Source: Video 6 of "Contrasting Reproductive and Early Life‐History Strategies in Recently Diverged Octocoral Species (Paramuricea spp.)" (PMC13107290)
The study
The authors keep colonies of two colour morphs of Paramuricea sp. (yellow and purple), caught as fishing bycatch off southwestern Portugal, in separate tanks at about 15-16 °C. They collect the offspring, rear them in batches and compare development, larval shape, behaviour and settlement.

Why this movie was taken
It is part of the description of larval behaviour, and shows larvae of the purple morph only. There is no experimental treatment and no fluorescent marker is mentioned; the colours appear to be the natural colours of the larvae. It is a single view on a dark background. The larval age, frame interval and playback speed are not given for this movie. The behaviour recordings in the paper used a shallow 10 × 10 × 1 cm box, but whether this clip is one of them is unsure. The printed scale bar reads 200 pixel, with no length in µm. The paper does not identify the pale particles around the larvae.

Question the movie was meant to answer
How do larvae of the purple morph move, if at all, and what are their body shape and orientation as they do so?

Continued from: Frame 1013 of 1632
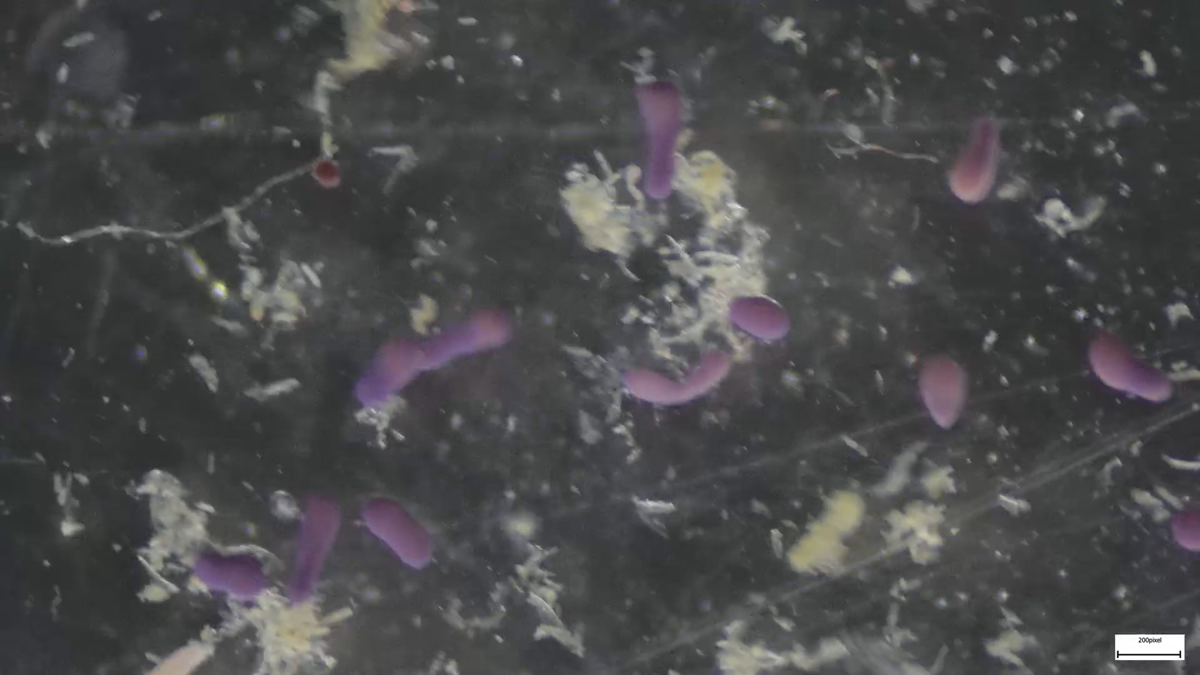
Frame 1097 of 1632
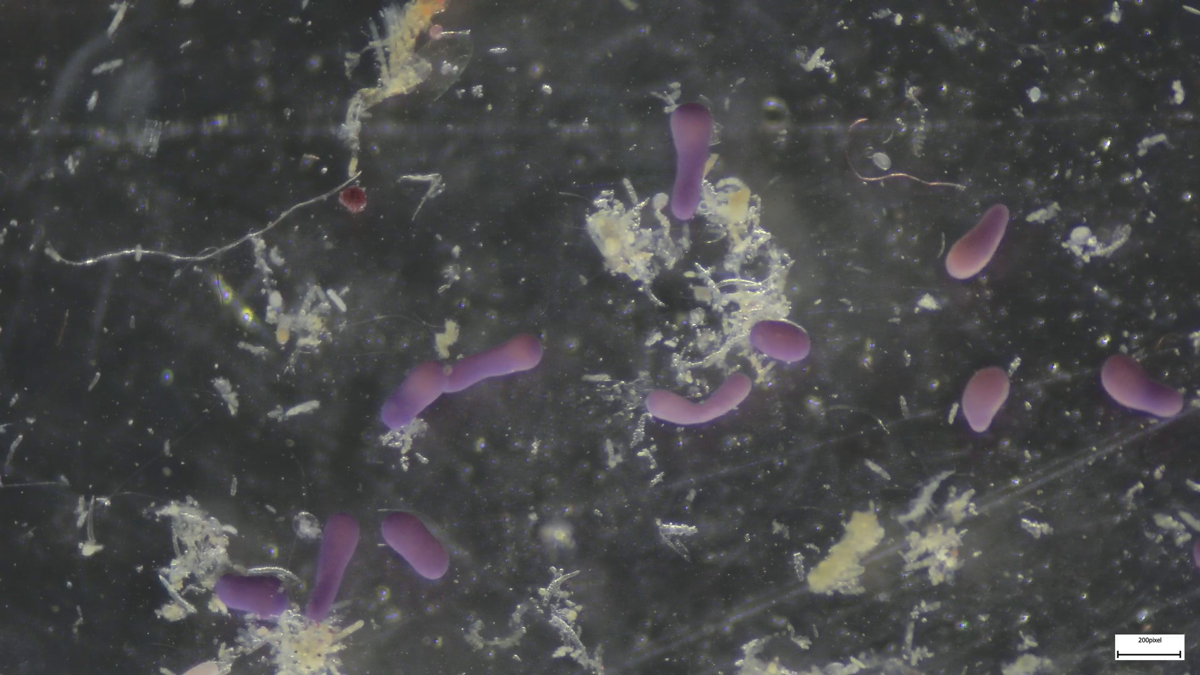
With the dish still from about frame 1027, two larvae now progress under their own power. The upper-right club glides steadily for roughly half its length, while the nearby debris stays put. It travels mainly along its own axis with the broader end leading, and its heading swings by roughly 15–20°. Steady progress without slowing fits ciliary thrust better than leftover water motion. This strengthens the case for broader-end-first swimming, the broad end presumably being aboral.

The pear-shaped larva also advances about a quarter of its length, likewise along its own axis with the broad end in front. It slows after frame 1055, so settling water could have helped at first, but axial progress in a different direction from the club's suggests its own cilia. Whether either is free in the water or gliding along the floor cannot be told from above. The oval, the crescent and the clubs among debris hold their positions and shapes, consistent with resting. The kinked body now shows a distinct boundary at its bend, supporting two overlapping larvae rather than one folding itself.

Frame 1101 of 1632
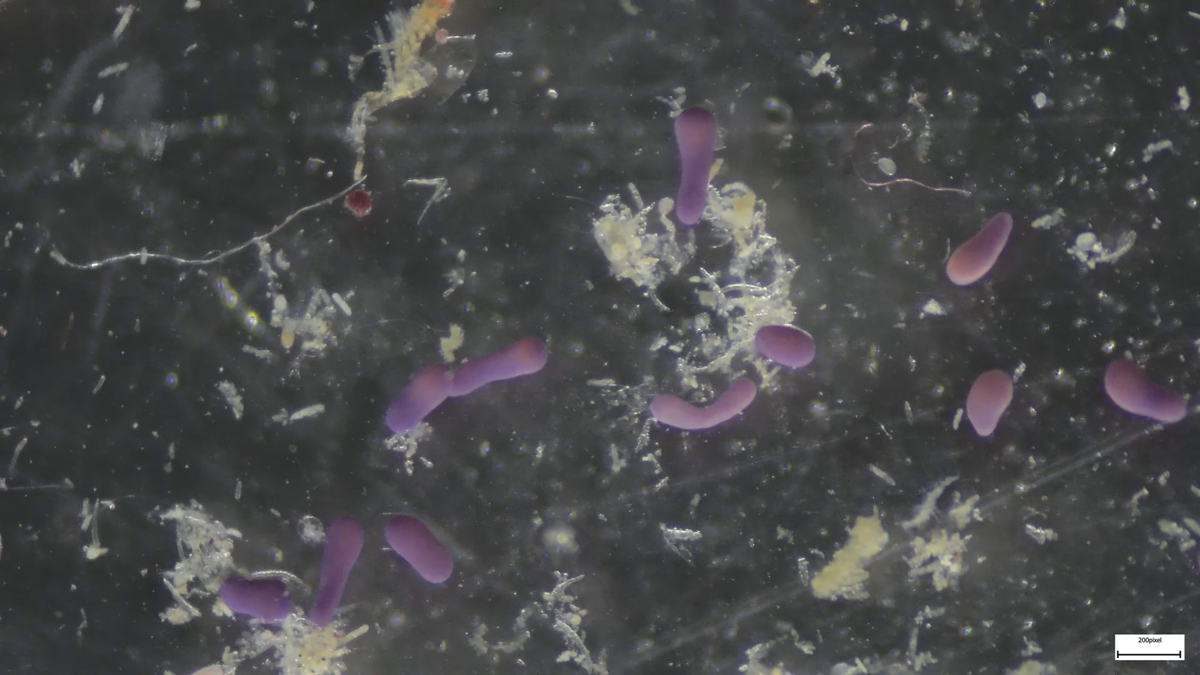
The larvae change little over these four frames: a small new movement of the dish carries them and the debris together by less than a tenth of a typical larval length. The crescent keeps its bend and its spacing from the oval larva, and the clubs touching debris stay in contact, so this brief nudge neither dislodges them nor provokes a visible contraction. They are probably still resting on the floor or lightly held by debris.

The upper-right club alone moves slightly differently, shifting by perhaps a twentieth of its length relative to nearby debris, toward its broader end. That matches the direction and approximate pace of its earlier glide, so its cilia are probably still driving it, but the shift is small enough that water lagging behind the dish could account for part of it. This interval therefore adds little to the evidence for broader-end-first swimming.

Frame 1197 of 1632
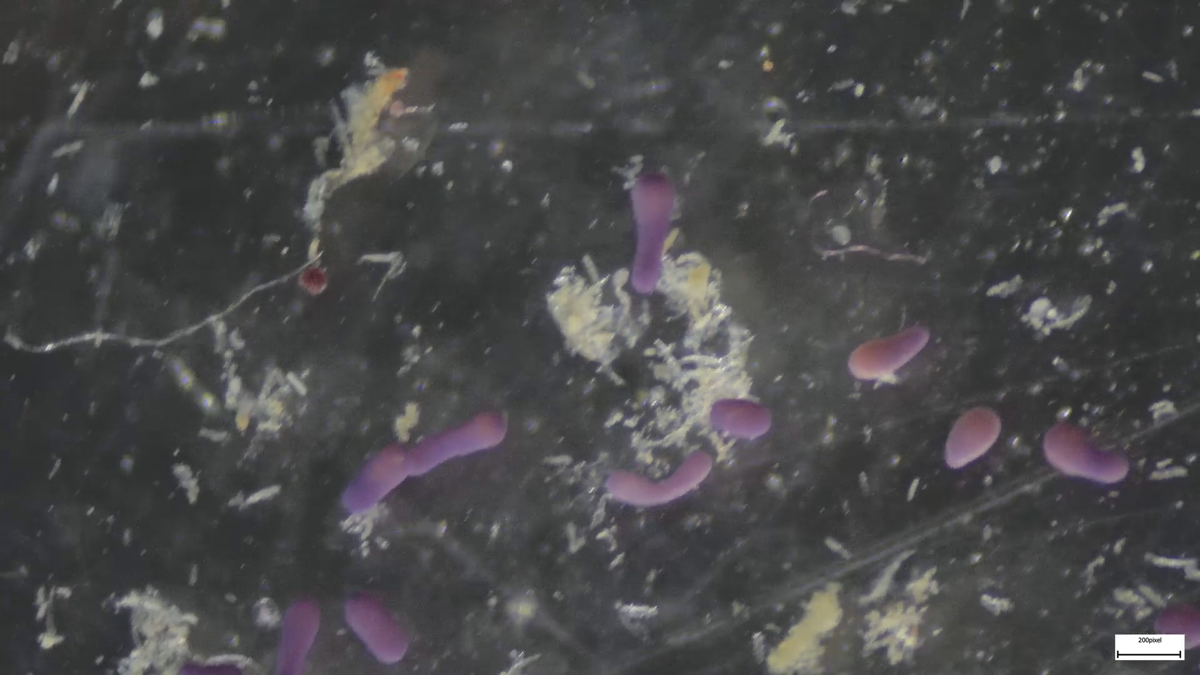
At least two larvae are moving under their own power, and both go broader end first. The upper-right club glides just over half its length relative to nearby debris, turning by roughly 20–25° and passing over a small pale particle, with most of the progress made while the dish is still, before about frame 1165. The pear-shaped larva advances about 0.6 of its length with its tapered end trailing, and its axis swings by about 20°. The two move in nearly opposite directions, so a shared current is unlikely; each is probably driven by its own cilia. This supports broader-end-first swimming across individuals.

The far-right larva shifts slightly toward its broader end and looks more bent, through contraction or rolling. The oval holds its place but pivots slowly by about 10°, a weak sign of ciliary activity in a larva that otherwise looks at rest. The crescent and the debris-touching clubs keep their shapes and spacing, even when the dish moves again after about frame 1165, consistent with resting.

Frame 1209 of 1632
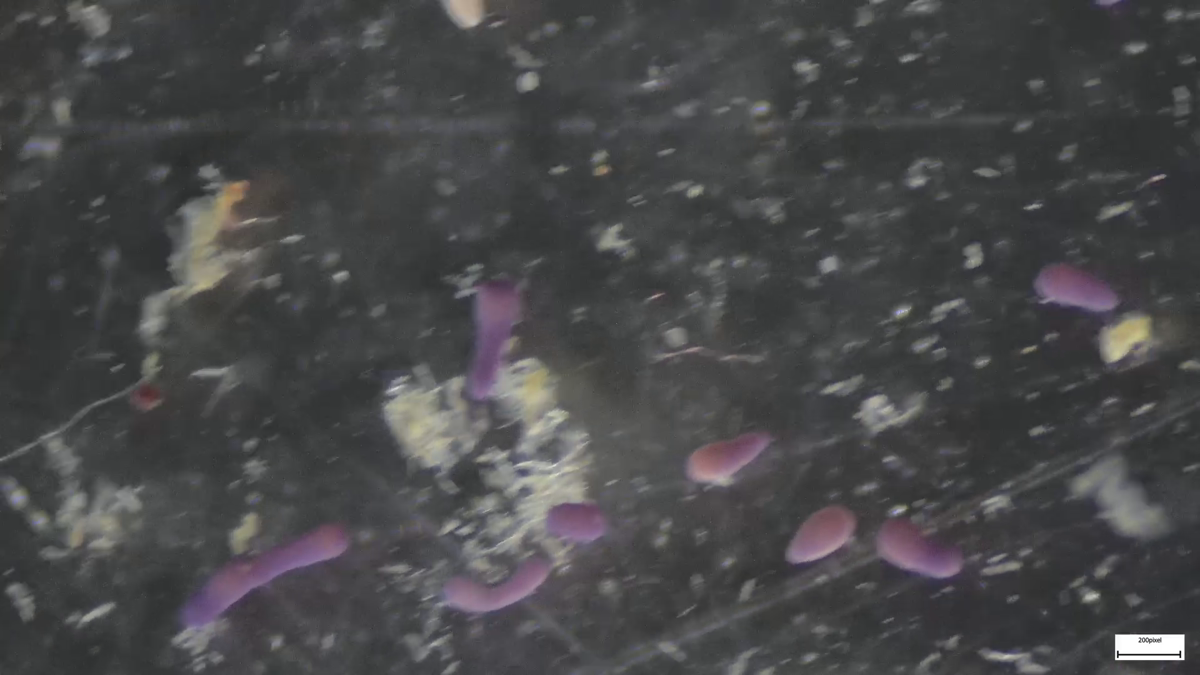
The larvae mostly ride with the dish, which moves again and turns slightly, fastest after about frame 1207, and any added motion looks passive. The club whose tapered end lies in debris tilts by several degrees in that last phase: its broader end lags while the tapered end keeps its place. Drag is probably swinging a body held lightly at the narrow end, though blur affects the angle. That supports entanglement over settlement, since other octocorals usually attach by the aboral end.

The pear-shaped larva also lags, by roughly a sixth of its length, and its axis leans over by about 10°. It was swimming before, so it is probably off the floor and easily turned by water, but cilia could contribute.

The crescent keeps its bend and its spacing from the oval, as if resting. The kinked body looks smoother as blur grows, so this is not evidence of straightening. A smooth, rod-like larva enters view and keeps its place beside yellowish debris.

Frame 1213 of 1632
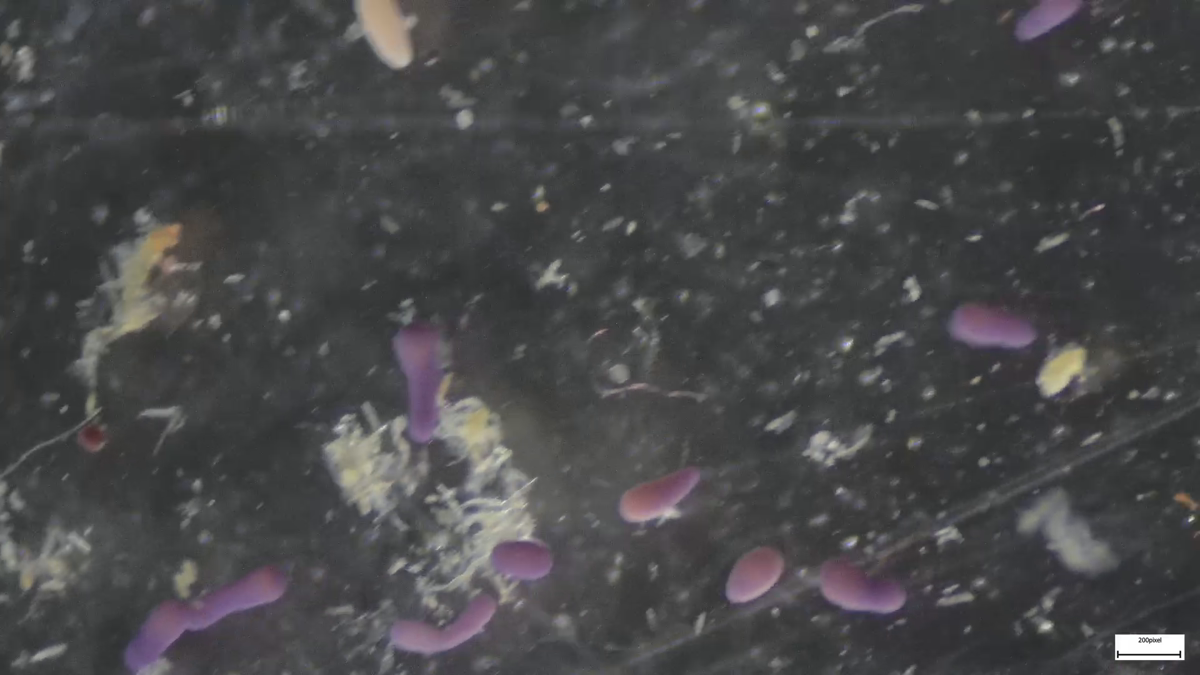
The larvae are still carried by the dish, and the changes in posture look like loosely held bodies responding to moving water. The club in the debris swings back by roughly 10°: its tapered tip stays put while the broad end, which lagged before, catches up and slightly overshoots. This quick return strengthens the reading of a body pivoting at a lightly held narrow end, not one settling by its broad end.

The rod beside the yellowish debris now separates from it by about a quarter of a body length, so it is probably suspended and not resting, as its earlier fixed place suggested. The move is too brief to credit to cilia.

With less blur, the kinked body again shows its boundary, supporting two overlapping larvae, and the crescent keeps its bend. More of a pale, smooth, elongated body enters view; it may be a weakly pigmented larva, but its identity is uncertain.

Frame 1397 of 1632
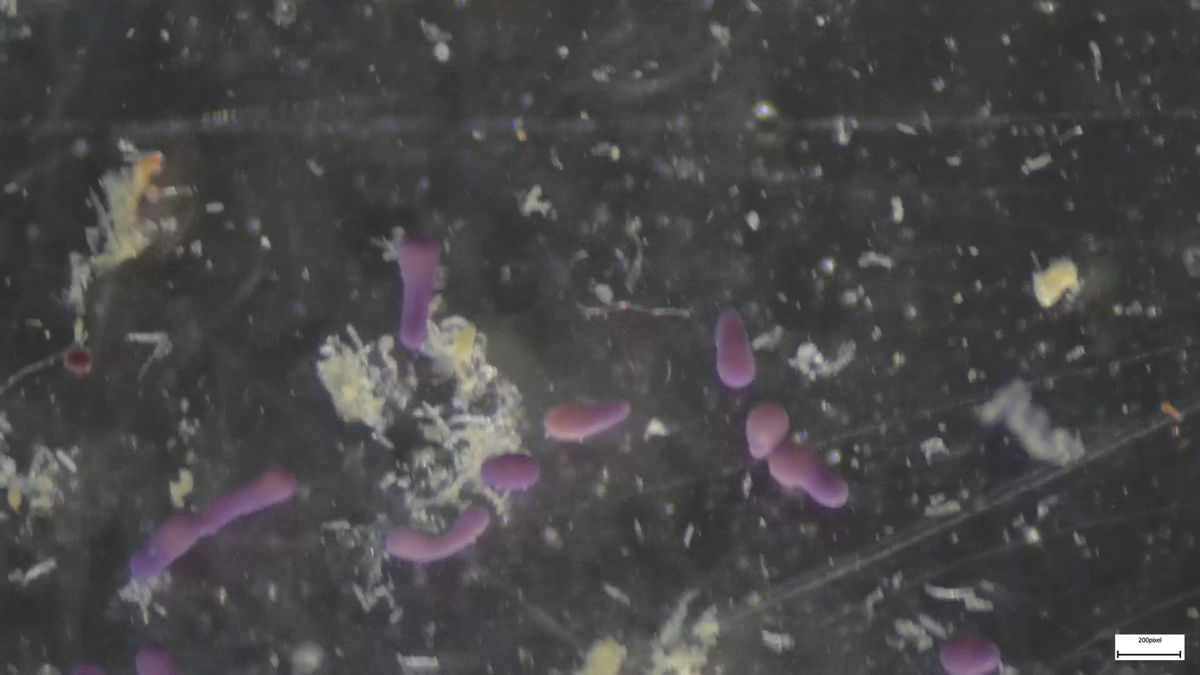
Ciliary swimming is now clearest in the rod beside the yellowish debris. Relative to that debris it travels about three body lengths, fairly steadily through several dish movements, its heading weaving a little, then turns so its path and long axis run almost at right angles to its starting axis. Its slightly broader end leads, and continued progress in this direction suggests that its first separation from the debris was swimming too. Another larva enters near the dish edge, shortens and lengthens as its heading swings, and leaves view after about one body length, also with its seemingly broader end in front.

The upper-right club glides about two-thirds of its length, leaving the pale particle behind it. The pear advances about 0.8 of its length the other way and turns upright, while the bent far-right larva closes in by about 0.4 of its own length. All lead with the broad end, so a common current is unlikely. By about frame 1300 the bent larva's broad front touches the pear's narrow rear end. The meeting may be chance.

The crescent, the oval and the club in debris stay nearly put; the club's narrow tip remains at the debris, with no sign of broad-end settlement. Two pale, smooth bodies, one curved, match larvae in size and form and hold their places, so they are probably resting, weakly pigmented planulae, though their morph is uncertain.

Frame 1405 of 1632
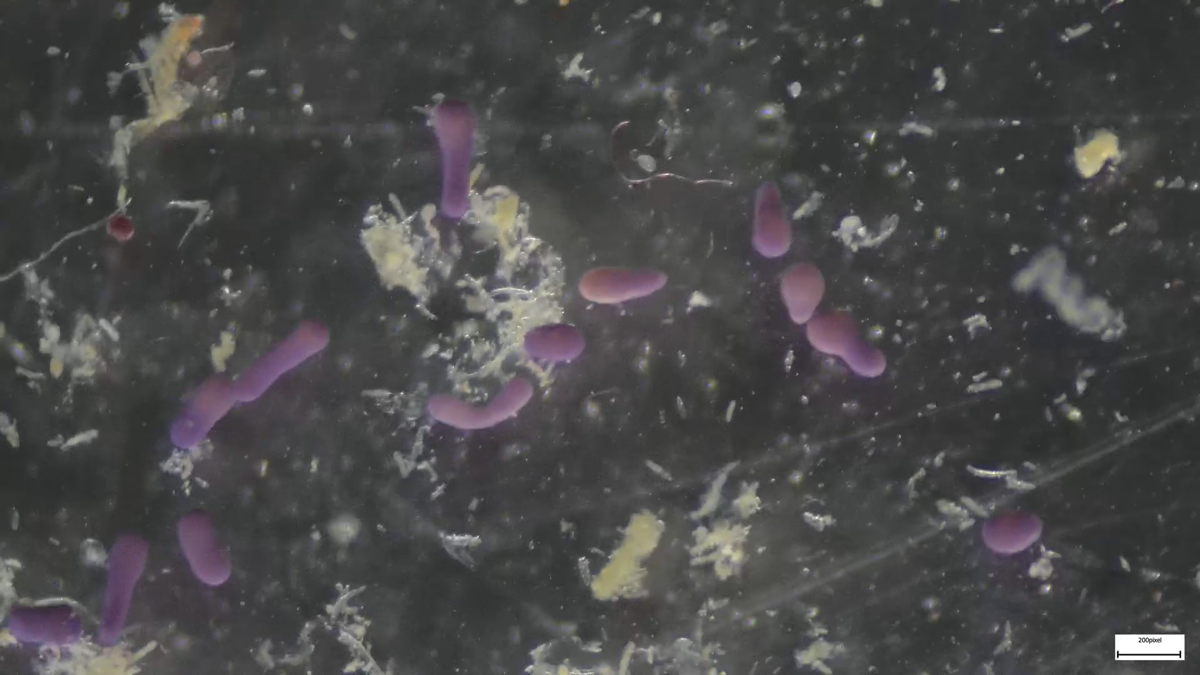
The two larvae in the long, kinked pair come apart and meet again, settling that this is not one folding body. As the dish moves, a clear gap opens between the upper larva and its lower partner around frame 1401, then closes by frame 1404. They were probably only touching or overlapping, with moving water swinging them at different rates.

Other larvae show the same fast lag and recovery. The club's broad end tips by roughly 15° while its narrow tip stays by the debris, then swings back upright, which again fits a light hold at the narrow end. The pear rocks away from upright and returns, with its narrow end staying at or very near the bent larva. These reversals within a few frames look passive, unlike the earlier slow, steady glides, so they say nothing about adhesion between the two.

The crescent keeps its bend. Three purple larvae beside the lower debris come back into view. Two of them, including the club with its narrow end toward that debris, lie where they did when last seen about 200 frames ago, which fits prolonged rest or a light hold. The third has turned by roughly 20° and shifted slightly, so it was not entirely inactive.

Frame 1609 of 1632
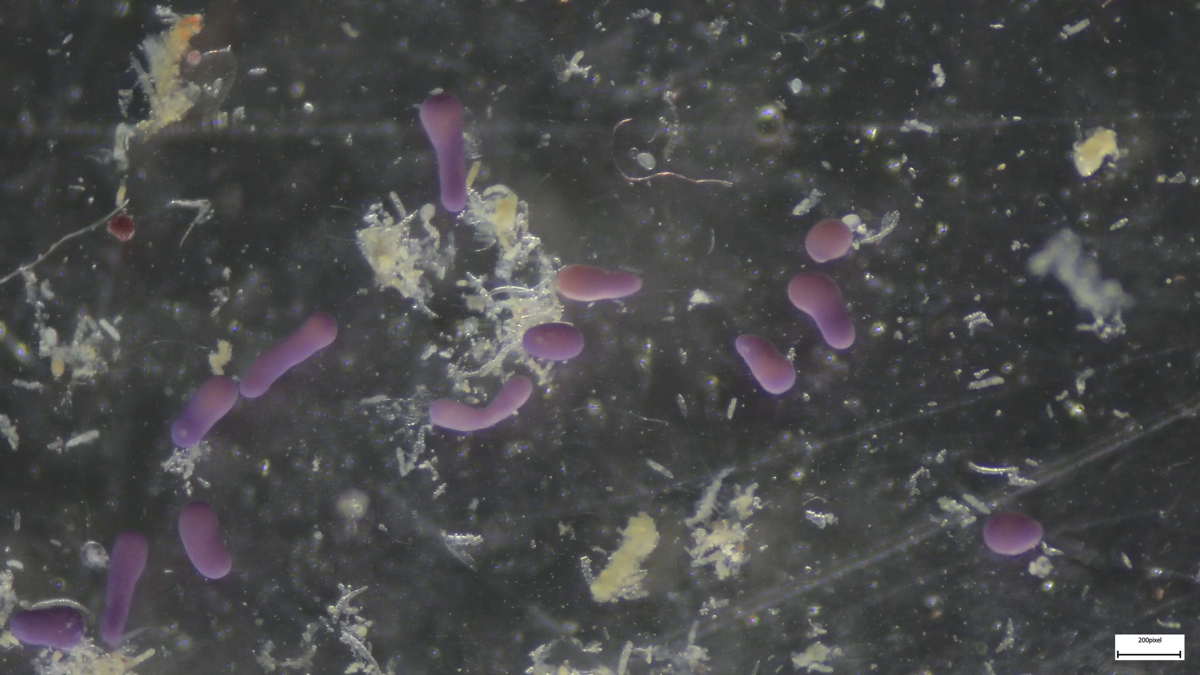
With the dish almost still, four larvae near the central debris move under their own cilia, all with the broader end leading. The rod covers nearly two body lengths on a curved path, slowing toward the end as its heading swings by about 70°; uneven ciliary thrust probably steers it. The pear carries on broad end first, drawing its narrow rear end away from the bent larva and gliding about 0.8 of its length to the branched debris. Its outline shortens to nearly round, more likely because it pitches end-on than because it contracts. The bent larva advances about 0.4 of its length while staying bent and turning by about 20°. The club beside the oval covers about a quarter, most of it in the first 40 frames. Their headings differ while nearby debris stays put, ruling out one shared current and strengthening broader-end-first swimming.

The pear's departure shows that its meeting was transient, with no sign of aggregation or adhesion. The kinked pair now shows a narrow gap. The crescent and oval rest, and the debris-held club tilts only slightly about its narrow tip. No larva settles.

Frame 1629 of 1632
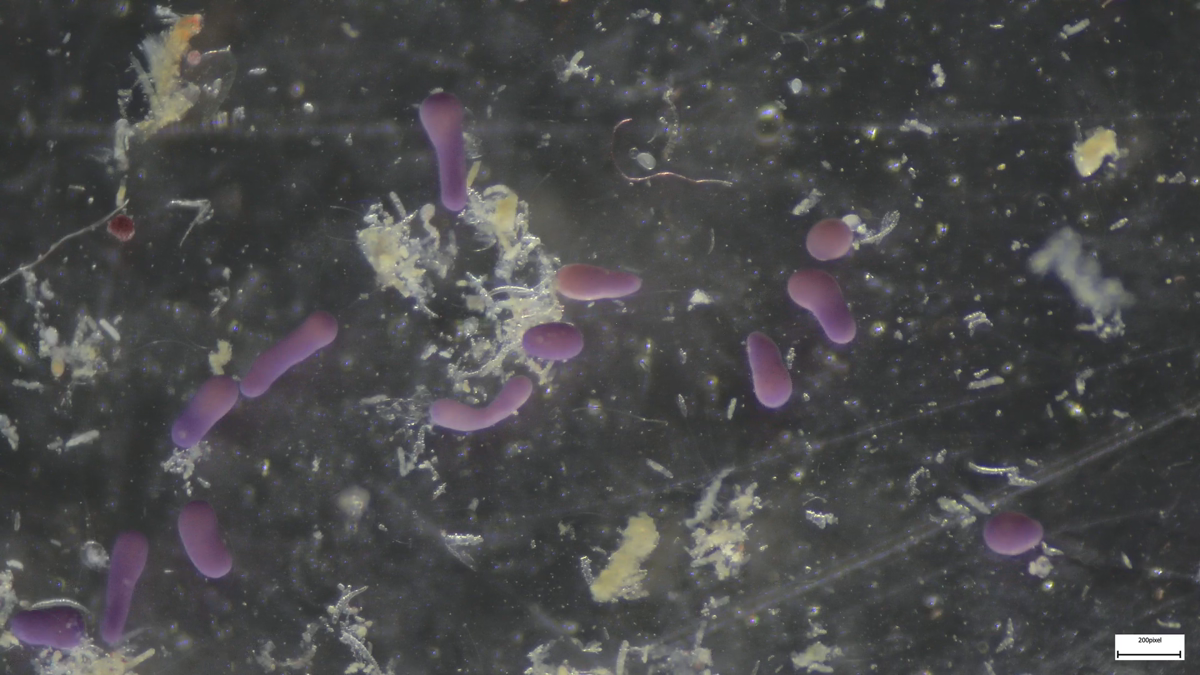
The rod is now steering more than travelling. It turns steadily by about 25° while its centre advances only about a tenth of a body length, with the broader end sweeping in the direction of the turn and the narrower end swinging the opposite way. The body pivots near its middle, not about a held tip, so stronger ciliary thrust along one flank is probably turning a free body. This turn is back the other way from the one that ended its arc, so the thrust imbalance has switched sides relative to the view, as it would if the larva rolls while it swims; roll itself is not resolved. Its outline lengthens slightly, more likely because it lies flatter than because it stretches.

The bent larva's narrow end draws in very slightly toward its broad end, perhaps through weak contraction or tilting, but the shift is close to what can be resolved. The pear stays nearly round beside the branched debris, holding its end-on posture without showing attachment. With the dish still, the crescent, oval, kinked pair and debris-held club keep their places. The movie therefore closes with activity still uneven among larvae.

